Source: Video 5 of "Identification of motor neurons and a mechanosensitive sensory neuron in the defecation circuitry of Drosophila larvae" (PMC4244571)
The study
The authors examine gut movements in Drosophila larvae and the neurons that may control them, using genetic labelling, calcium imaging, electrical recording and light activation.

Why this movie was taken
It images two neuron groups at once, labelled by PDF-Gal4 and HGN1-Gal4, with cell bodies in the terminal segments of the ventral nerve cord (VNC). Both drivers express the calcium sensor GCaMP5 (brighter when calcium rises). An intact third-instar larva was held in PBS under a cover glass, lateral side up, and filmed by confocal microscopy (20x air objective). Single panel: left is ventral, right is dorsal. The paper places PDF cell bodies near the ventral surface and HGN1 cell bodies more dorsal and posterior; their processes overlap in the VNC. The frames carry no labels. The display is false-coloured, apparently pale/blue for low signal and orange/yellow for high, but no colour bar is shown. No stimulus is described. Frame interval, playback speed and scale are not given. The larva may shift slightly.

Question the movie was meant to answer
How does calcium change over time in the two neuron groups, and how does activity in one relate to the other?

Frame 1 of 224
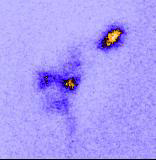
Two groups of efferent neurons in the terminal ventral nerve cord are being watched in an intact larva. Other work shows that the posterior PDF neurons send peptide-containing axons to the hindgut, and HGN1 neurons also innervate the hindgut. Together they could coordinate the muscle contractions that move and expel gut contents. When such a neuron fires, calcium enters through voltage-gated channels, drives transmitter or peptide release, and brightens GCaMP5. With no stimulus described, the movie tests spontaneous activity: whether each group has calcium rises, and whether they coincide, follow one another or occur independently.

At the start, the brightest structure is a compact, isolated oval on the dorsal side, which is probably an HGN1 cell body, or several overlapping ones. The ventral-most patch probably contains PDF cell bodies and is much dimmer. Between them, a small bright focus sits within diffuse signal that extends along the cord, probably neuropil where processes of both groups overlap, although the focus could be another soma.

The dorsal cell may already be in a calcium rise, but stronger sensor expression, more cells or better focus could look the same. One frame therefore gives only a starting level, and since both groups carry the same sensor, position alone separates them.

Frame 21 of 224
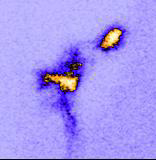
The terminal efferent neurons have entered a large spontaneous calcium rise, after a smaller one that faded without recruiting the PDF somata. The HGN1 soma and central neuropil first dim from their starting levels, so both were probably already somewhat elevated at the start. Around frames 13 to 16 the neuropil and longitudinal tract brighten modestly, with at most a slight rise in HGN1, then fall back; from frame 19 all three climb steeply together. Now GCaMP5 brightens most in the central neuropil and the process joining it to the ventral PDF region. The HGN1 soma also roughly doubles, and part of it nears the display ceiling, which hides some of its rise. The ventral-most soma region lags, brightening mainly where that process enters.

This pattern suggests calcium entry in neurites first. In many insect neurons, spikes arise there and reach the soma weakened. The central focus therefore looks more like neuropil than another soma.

HGN1 and neuropil rise too close together to order. Shared input or one group exciting the other would both fit, and the overlapping neurites cannot be assigned. A focus shift is less likely because the somata hold position and brightening is uneven.

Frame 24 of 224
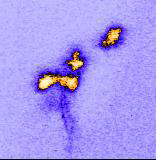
Calcium is now climbing in the ventral PDF somata while the HGN1 soma declines, so the two groups are in different phases of the same episode. The ventral-most soma region, which lagged at onset, fills progressively and becomes as bright as the central neuropil or brighter, while that neuropil and the longitudinal tract begin to fade. This strengthens the neurite-first reading: calcium probably enters the cell body as spikes or depolarization spread back from the neurites, then clears more slowly there because of the soma's larger volume.

A second focus, between the central neuropil and the HGN1 soma, also brightens late. It could be another PDF soma or a separate branch.

Compared soma to soma, HGN1 peaks before PDF. HGN1 might excite PDF neurons, or shared input might reach them with different delays; this sequence alone cannot decide. A slight focus change could contribute to HGN1's dimming.

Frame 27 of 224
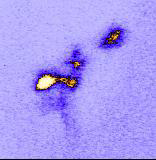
The PDF somata are still gaining calcium while the rest of the labelled circuit recovers. The ventral soma region grows steadily to the top of the display range, where further rises would be hidden, while the HGN1 soma, central neuropil and longitudinal tract all fade. Falling neurite calcium suggests that firing has slowed and that pumps and exchangers are clearing it. Continued calcium entry or store release in the PDF cell bodies could sustain their rise, with slow sensor kinetics contributing.

The HGN1 soma dims early, so soma volume alone, as I suggested before, does not explain the PDF delay; the two cell types probably differ in input or calcium handling. The focus between the neuropil and HGN1 fades with the neurites, unlike the ventral somata, making a branch more likely than another PDF soma.

The HGN1-then-PDF soma order now looks firmer, but does not show that HGN1 drives PDF. A focus shift could exaggerate these opposing changes.

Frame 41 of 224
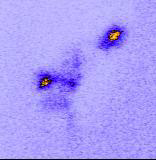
The PDF neurons are now recovering, ending the calcium episode, while the HGN1 soma stays near its resting level apart from one small, brief bump. Calcium clears from the fine compartments first: the focus nearest HGN1 fades within about four frames, then the central neuropil and the process joining it to the PDF somata dim together. The PDF somata hold near the display ceiling briefly, then decline steadily and remain the last part of this group clearly lit.

Without renewed firing, membrane pumps, exchangers and uptake into stores would produce this smooth decay. Thin neurites clear faster because they have more membrane for their volume, so slow somatic clearance may explain much of the PDF tail, with less need for the continued entry I suggested earlier.

The HGN1 bump comes around frames 31 to 33, as the neuropil's decay pauses and the tract brightens slightly, so it could be a weak burst. The PDF somata keep declining through it. HGN1 otherwise holds fairly steady, so a loss of focus across the whole cord does not explain the PDF decay. PDF calcium thus outlasts HGN1 calcium in this episode, but somatic calcium may not show how long either group actually fired.

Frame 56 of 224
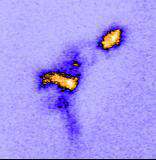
A second spontaneous episode has begun, so this circuit fires repeatedly without any described stimulus. The PDF somata first finish their decay while the HGN1 soma stays at rest. Then the HGN1 soma, the central neuropil and the longitudinal tract brighten almost together from about frame 51, in steps over some six frames, and a faint strand between the HGN1 soma and the neuropil becomes visible, probably HGN1's own neurite. The process toward the PDF somata rises with them, slightly behind the neuropil, and becomes intense, yet the PDF somata have so far brightened mainly on the side where it enters.

The same neurite-first, HGN1-before-PDF soma order has now recurred, so it is probably a property of the circuit rather than chance. The tract rises with HGN1, but that does not show whose neurites fill it: the study's 3-D reconstruction shows longitudinal processes leaving the terminal neuropil with strong PDF label and little or no HGN1 label. PDF neurites may therefore already be active.

HGN1 could be exciting PDF neurons, or a shared rhythmic input could recruit both. Slow somatic calcium could also exaggerate the delay, since the overlapping neuropil rises alongside HGN1.

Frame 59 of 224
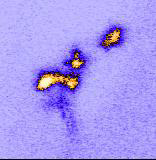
The second episode is now passing from its HGN1-weighted phase into its PDF-weighted phase, as the first one did. Calcium fills the PDF somata within about a frame and keeps climbing, while the HGN1 soma, central neuropil and longitudinal tract decline. Firing that drives the neurites has probably slowed already, while calcium is still building up in the PDF cell bodies.

The focus between the neuropil and HGN1 brightens sharply alongside the PDF somata and then holds, as the HGN1 soma and its faint strand fade. This timing suggests that the focus belongs to PDF neurons, and its irregular, spiky outline fits a branching neurite better than a soma. The strand's loss with HGN1 supports its assignment to that cell.

Two matching episodes make a reliable HGN1-before-PDF delay more likely, though they still cannot separate excitation by HGN1 from shared input. A body movement tied to each episode could also shift focus repeatably.

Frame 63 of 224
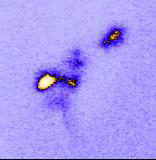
The PDF somata have reached the peak of the second episode while calcium is already clearing from almost everywhere else. They fill evenly to the display ceiling, even as the process joining them to the central neuropil dims and thins. The focus nearer HGN1 fades fastest, and the longitudinal tract and HGN1 soma also decline, with HGN1 approaching its resting level. The first episode ended in the same way.

Because the somata brighten while their own process loses signal, calcium moving in from that process, as I suggested earlier, is unlikely to supply this late rise. Entry through the somatic membrane or release from stores probably does, with slow sensor kinetics adding to it, although the thicker soma also looks brighter at equal calcium.

The PDF branches therefore probably stop firing well before their somata peak. The gap between the HGN1 and PDF soma peaks may exaggerate the true firing delay.

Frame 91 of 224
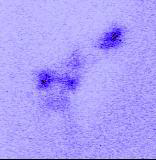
The HGN1 neurons have gone through another calcium rise, but this time without a matching PDF soma response. As the PDF somata recover from their peak, the HGN1 soma brightens again, peaking around frame 73 almost as bright as in the second episode. The central neuropil, longitudinal tract, faint HGN1 strand and process toward the PDF somata rise with it, but the neuropil stays clearly weaker than before. The PDF somata are still at roughly half their peak brightness and keep declining, apart from a slight brightening where the process enters, and the focus nearer HGN1 shows only weak, diffuse signal. All compartments then dim to a quiet state.

HGN1 activity therefore does not always produce a large PDF soma rise. A weak HGN1 burst is not an obvious reason, since its soma became so bright. PDF neurons may be refractory after their recent firing, or the drive reaching the neuropil may have been too small. Their neurites may still have responded, since the joining process brightened.

The missing response at the focus supports its PDF assignment. Every compartment ends somewhat dimmer than its earlier resting level, so bleaching or slow focus drift probably adds to HGN1's final dimness.

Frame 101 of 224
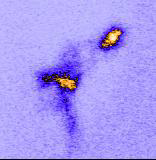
The terminal circuit has finished recovering and launched another spontaneous episode. Calcium first drifts down to resting level in every compartment. Then the HGN1 soma, central neuropil and longitudinal tract start rising within about the same frame, and two frames later the HGN1 soma and neuropil are intensely bright. The abrupt rise after a flat baseline suggests a burst of firing that opens many voltage-gated calcium channels at once, rather than a slow build-up of somatic calcium.

The PDF somata have barely responded, brightening mainly along the edge where their process enters, although that process is already well lit. The focus assigned to PDF neurons is still only diffuse. The onset pattern thus recurs, but PDF recruitment is not yet evident.

The HGN1 soma is so far no brighter than in the last, unmatched rise, but the PDF somata have now cleared their calcium and the neuropil is already slightly brighter. A full PDF response would therefore fit recovery from refractoriness or stronger drive in the neuropil, and would be harder to explain by a stronger HGN1 burst alone.

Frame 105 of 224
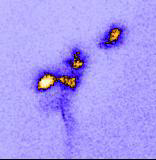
The PDF neurons have now been fully recruited, so the HGN1 rise after the pause is followed by a complete paired episode, the third so far. The focus assigned to PDF neurites goes from diffuse to bright within two frames, while the HGN1 soma and central neuropil are still near their peaks. The PDF somata only start to brighten then, and reach the display ceiling two frames later as HGN1, neuropil and tract decline.

PDF neurites therefore probably become active while HGN1 calcium is still high, so the two groups' firing may overlap more than their soma peaks suggest. The focus leads the PDF somata here, rather than rising with them as I described in the second episode.

The focus's sharp ignition suggests that PDF neurons crossed a firing threshold. The HGN1 soma peaks no brighter than in the unmatched rise, but the neuropil becomes clearly brighter and the PDF somata were at rest, so larger total input or restored PDF excitability could explain why the threshold is reached now. HGN1 excitation and shared input both remain possible. HGN1 fades first on the side facing the neuropil, perhaps because several cells overlap there or focus shifts slightly.

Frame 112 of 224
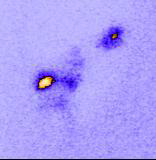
The third paired episode is ending, and calcium leaves the PDF neurites well before the PDF somata. The PDF-assigned focus dims modestly at first, then drops to a diffuse glow within about two frames; the central neuropil falls more steadily over the same period. The longitudinal tract narrows to a straight, more ventral strand that outlasts the broader, more dorsal signal seen at onset, before it too fades. That strand may belong to PDF neurites, although a small focus shift could also reveal it. Firing has probably stopped in the PDF neurites, and pumps and exchangers quickly clear these thin compartments, although the colour scale may sharpen the focus's apparent step.

The PDF somata hold near the display ceiling through this loss and have only begun to shrink from their edges. Their long tail thus recurs for a third time and probably reflects slow somatic clearance more than continued firing, so it says little about how long peptide is released at the hindgut.

The HGN1 soma declines early and is reduced to a small bright core, perhaps its thickest part or one of several overlapping cells. HGN1 has not risen again while the PDF somata remain loaded, so this episode does not test refractoriness.

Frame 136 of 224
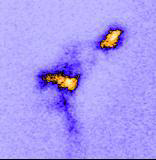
The terminal circuit has reset and entered a fourth large spontaneous episode, again led by the HGN1 soma and shared neurites. The PDF somata first lose their calcium load steadily, fading to a small faint core. Meanwhile the HGN1 soma recovers slightly to a steady low level, and around frames 119 to 123 the neuropil, tract and HGN1 strand brighten weakly without recruiting PDF neurons. From about frame 129, HGN1 and the central neuropil brighten modestly, pause, and then become intense within about four more frames, together with the tract, the strand and the process toward the PDF somata.

That process is strongly lit up to the edge of the PDF somata, but most of their volume and the PDF-assigned focus remain dim. PDF recruitment is therefore not yet clear, because some of the process signal could come from HGN1 neurites.

The main climb comes about 35 frames after the last, similar to the gap between the first two episodes; the longer gap between them contained the unmatched HGN1 rise. The spacing hints at a rhythmic drive. The small neuropil rise came before PDF calcium had fully cleared, but it was weak enough to fail without any refractoriness, so that idea remains untested here.

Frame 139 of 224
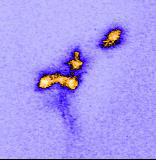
The PDF neurons have now joined the fourth episode, repeating the recruitment seen in the three earlier paired episodes. The focus assigned to PDF neurites ignites within a single frame while the HGN1 soma is still close to its peak. The PDF somata begin to brighten in that same frame and are near the display ceiling two frames later. Meanwhile, HGN1 dims, first again on its neuropil-facing side, and its strand and the longitudinal tract fade.

The repeated, sudden ignition of the focus supports a threshold-like burst in PDF neurons, set off either by HGN1 excitation or by slightly later shared input. A stalk extending from the focus lights more fully after its core, and is probably another PDF branch. The central neuropil stays bright as HGN1's own strand fades, so PDF neurites probably now supply more of its signal. Because the focus appears just as that strand is lost, a small, repeatable focus shift during each episode could exaggerate the switch.

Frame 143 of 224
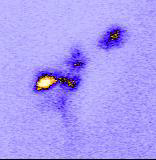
The fourth episode is already shutting down in the neurites, while the PDF somata alone hold their calcium load. They reach the display ceiling within a frame and stay there as the process joining them to the neuropil thins to a patchy strand. The stalk of the PDF-assigned focus fades first, then its core, along with the central neuropil. A stalk that lights after the core and clears before it fits a thinner branch with less calcium, which pumps and exchangers remove faster.

The HGN1 soma declines over the same frames to a small core, and the longitudinal tract weakens. Firing has therefore probably fallen in both groups at about the same time, which would fit the loss of a shared input or PDF neurons losing HGN1 excitation.

The PDF neurites seem to stay bright for less time than in the third episode, yet their somata still reach the ceiling. Somatic brightness is thus a poor guide to burst length, partly because the display saturates.

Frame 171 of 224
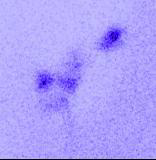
The terminal circuit has returned to rest, and no fifth episode has begun. PDF-assigned neurites clear first: their focus and the process joining them to the central neuropil lose most of their signal within about five frames. The PDF somata fall from the display ceiling, quickly at first and then more slowly, until they are only about as bright as the resting neuropil. This decelerating decay fits pumps and exchangers that export less calcium as its level drops, with no sign of renewed firing.

HGN1 flickers slightly around a low level and ends a little dimmer, without a rise that could recruit PDF neurons. PDF somata have been nearly clear for several frames, so their recovery does not by itself immediately trigger HGN1.

About 35 frames have passed since the fourth onset became clear, so another episode was due around now if the drive is strictly regular. Its absence suggests a looser rhythm, though a short delay would still fit.

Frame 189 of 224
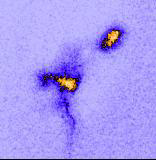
The terminal circuit has ended its longest gap between large onsets so far and begun a fifth spontaneous episode. Calcium stays low in every compartment for about eleven more frames, then the HGN1 soma, central neuropil and longitudinal tract rise together. The process toward the PDF somata brightens strongly only in the last frame or two. PDF somata and their assigned focus remain dim, so PDF recruitment is not yet evident.

The onset comes roughly 50 frames after the fourth episode's main climb, against about 35 for the shorter gaps, which supports a loose rhythm. No clear HGN1 rise interrupted this pause, so the unmatched rise is not needed to explain the earlier long gap.

Calcium climbs in steps over about seven frames, with a pause before the final jump, as in the fourth episode and unlike the abrupt third. Firing probably accelerates in stages, or HGN1 cells join progressively. The tract again rises with HGN1, but which group's neurites it contains remains open, because shared input reaching PDF neurites could light both tract and neuropil this early.

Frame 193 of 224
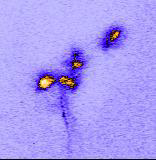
The PDF neurons have now been recruited, completing a fifth paired episode. Although HGN1 calcium climbed in steps this time, the PDF-assigned focus still ignites within two frames, supporting a threshold-like PDF burst. It lights while the HGN1 soma is still bright, peaks a frame later, and is already fading as the PDF somata reach the display ceiling. HGN1 meanwhile shrinks to a small core, and the central neuropil and joining process dim. Neurite firing has therefore probably begun to slow while somatic calcium is still building. The HGN1 soma peaked dimmer here than in the earlier unmatched rise, so its brightness alone does not predict whether PDF neurons are recruited.

The longitudinal tract again resolves into two strands: the more dorsal one, lit at onset, fades, while a straighter, more ventral one persists, as in the third episode. Two sets of neurites may run separately there, the ventral one lighting with the PDF phase, although a repeated slight focus shift could produce the same switch. The repeated order makes HGN1-before-PDF recruitment reliable when PDF neurons do respond, but shared input with different delays remains possible.

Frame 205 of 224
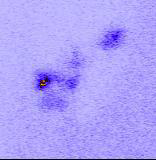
The fifth episode is ending as calcium clears from the PDF neurites, leaving the PDF somata with their familiar slow tail. The PDF-assigned focus and central neuropil fade moderately for about three frames, then the focus drops to a diffuse glow while the somata are still near the display ceiling and only afterwards shrink steadily. PDF firing has therefore probably stopped, with pumps and exchangers emptying the thin neurites before the thicker cell bodies.

The ventral strand of the longitudinal tract holds while HGN1 dims, then fades with the PDF neurites, which fits PDF neurites there but does not prove it. HGN1 settles to a low level with only flicker and no new rise.

A diffuse patch beside the PDF somata, on the tract's ventral side, stays faint through most of this interval but brightens abruptly in its last frame, just as the tract becomes almost invisible. Similar faint signal has been present there since the start. A small focus shift best explains this abrupt exchange, and the patch could be another labelled cell below the focal plane; a late calcium rise in it is less likely.

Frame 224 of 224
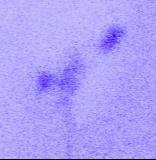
The PDF neurons finish clearing calcium from the fifth episode, and the terminal circuit ends at rest. The PDF somata lose most of their signal by about ten frames into this interval, then level off. The HGN1 soma, central neuropil and tract brighten slightly in the last frames, but no more than their usual flicker, so a sixth episode is not evident.

The diffuse patch beside the PDF somata fades back within about three frames, while the longitudinal tract later faintly reappears in its usual place. This favours tissue moving through the focal plane over a late-firing cell. Resting signal is now lower in every labelled region than early in the movie, probably through bleaching or slow focus drift, so falling peak heights across episodes need not mean weaker firing.

Overall, five HGN1 rises each preceded a PDF soma rise, and no PDF soma rise occurred alone, but one HGN1 soma rise of similar size went unmatched and several small rises recruited nothing. HGN1 and PDF activity is therefore ordered and strongly but not obligatorily coupled, and only silencing or selectively activating HGN1 could separate direct excitation from shared input.

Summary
Two groups of efferent neurons in the terminal nerve cord, which other work shows innervate the larval hindgut, fire spontaneously in linked episodes. GCaMP5 reports five paired episodes, evident by frames 21, 56, 101, 136 and 189. In each, the HGN1 soma, central neuropil and longitudinal tract brighten first. The process toward the PDF somata rises with them or just behind, and the PDF somata fill 2 to 7 frames after HGN1 (by 24, 59, 105, 139, 193) while HGN1 declines. Calcium then leaves the neurites quickly and the PDF somata slowly, probably through pumps and exchangers. Main onsets are about 30 to 50 frames apart, so the rhythm is loose; real time is unknown, and every fourth frame repeats the one before, so short delays are good only to about a frame. Around frame 73, HGN1 rises once without a PDF soma response. Smaller neuropil rises (13 to 16, 119 to 123) also recruit nothing. By frame 224 all compartments are quiet. This sequence could let the two groups act on the hindgut in order, but no gut movement is visible here.

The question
Both groups show repeated, spontaneous calcium rises, and they are coupled in a fixed order: each PDF soma rise follows an HGN1 rise, and no PDF soma rise occurs alone. Frames 21–27, 56–63, 101–105, 136–143 and 189–193 show this order. The reverse does not hold: in frames 63–91 the HGN1 soma becomes about as bright as in the third and fourth episodes, and brighter than in the fifth, yet the PDF somata keep declining.

The movie answers the timing question clearly for somata, but the relationship only partly. HGN1 could excite PDF neurons, or shared input could reach them with different delays. Both groups carry one sensor, so overlapping neurites cannot be assigned. The study's 3-D reconstruction shows longitudinal processes with strong PDF label and little or no HGN1 label, so the early tract signal could mean that PDF neurites respond well before their somata. Slow somatic calcium, display saturation and small focus shifts may also distort the delay.

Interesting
1. The unmatched HGN1 rise (frames 63–91) came while PDF somata were still at roughly half their peak brightness. The HGN1 soma response was not weak, but the neuropil rise was smaller than in any paired episode. PDF neurons may be refractory, or the total drive in the neuropil too small. It happened once, so confidence is low. Activating HGN1 with light at set delays after a PDF burst, while recording PDF voltage, would test this.

2. The PDF-assigned focus ignites within one or two frames (105, 139, 193), even when HGN1 rises in steps, and smaller neuropil rises do not light it. This suggests a threshold-like burst. I am moderately sure of the sudden onset but less sure of its cause, since the colour scale and a focus shift could sharpen it. Graded HGN1 activation with separate sensors in each group would test it.

3. PDF somata keep brightening, or stay bright, as their neurites dim (frames 63, 112, 143, 205). Somatic calcium may therefore outlast firing and peptide release. I am fairly sure of the mismatch, but not whether entry, stores or slow clearance sustains it. Combined voltage and calcium imaging, blocking store release, and imaging terminals on the hindgut would help.

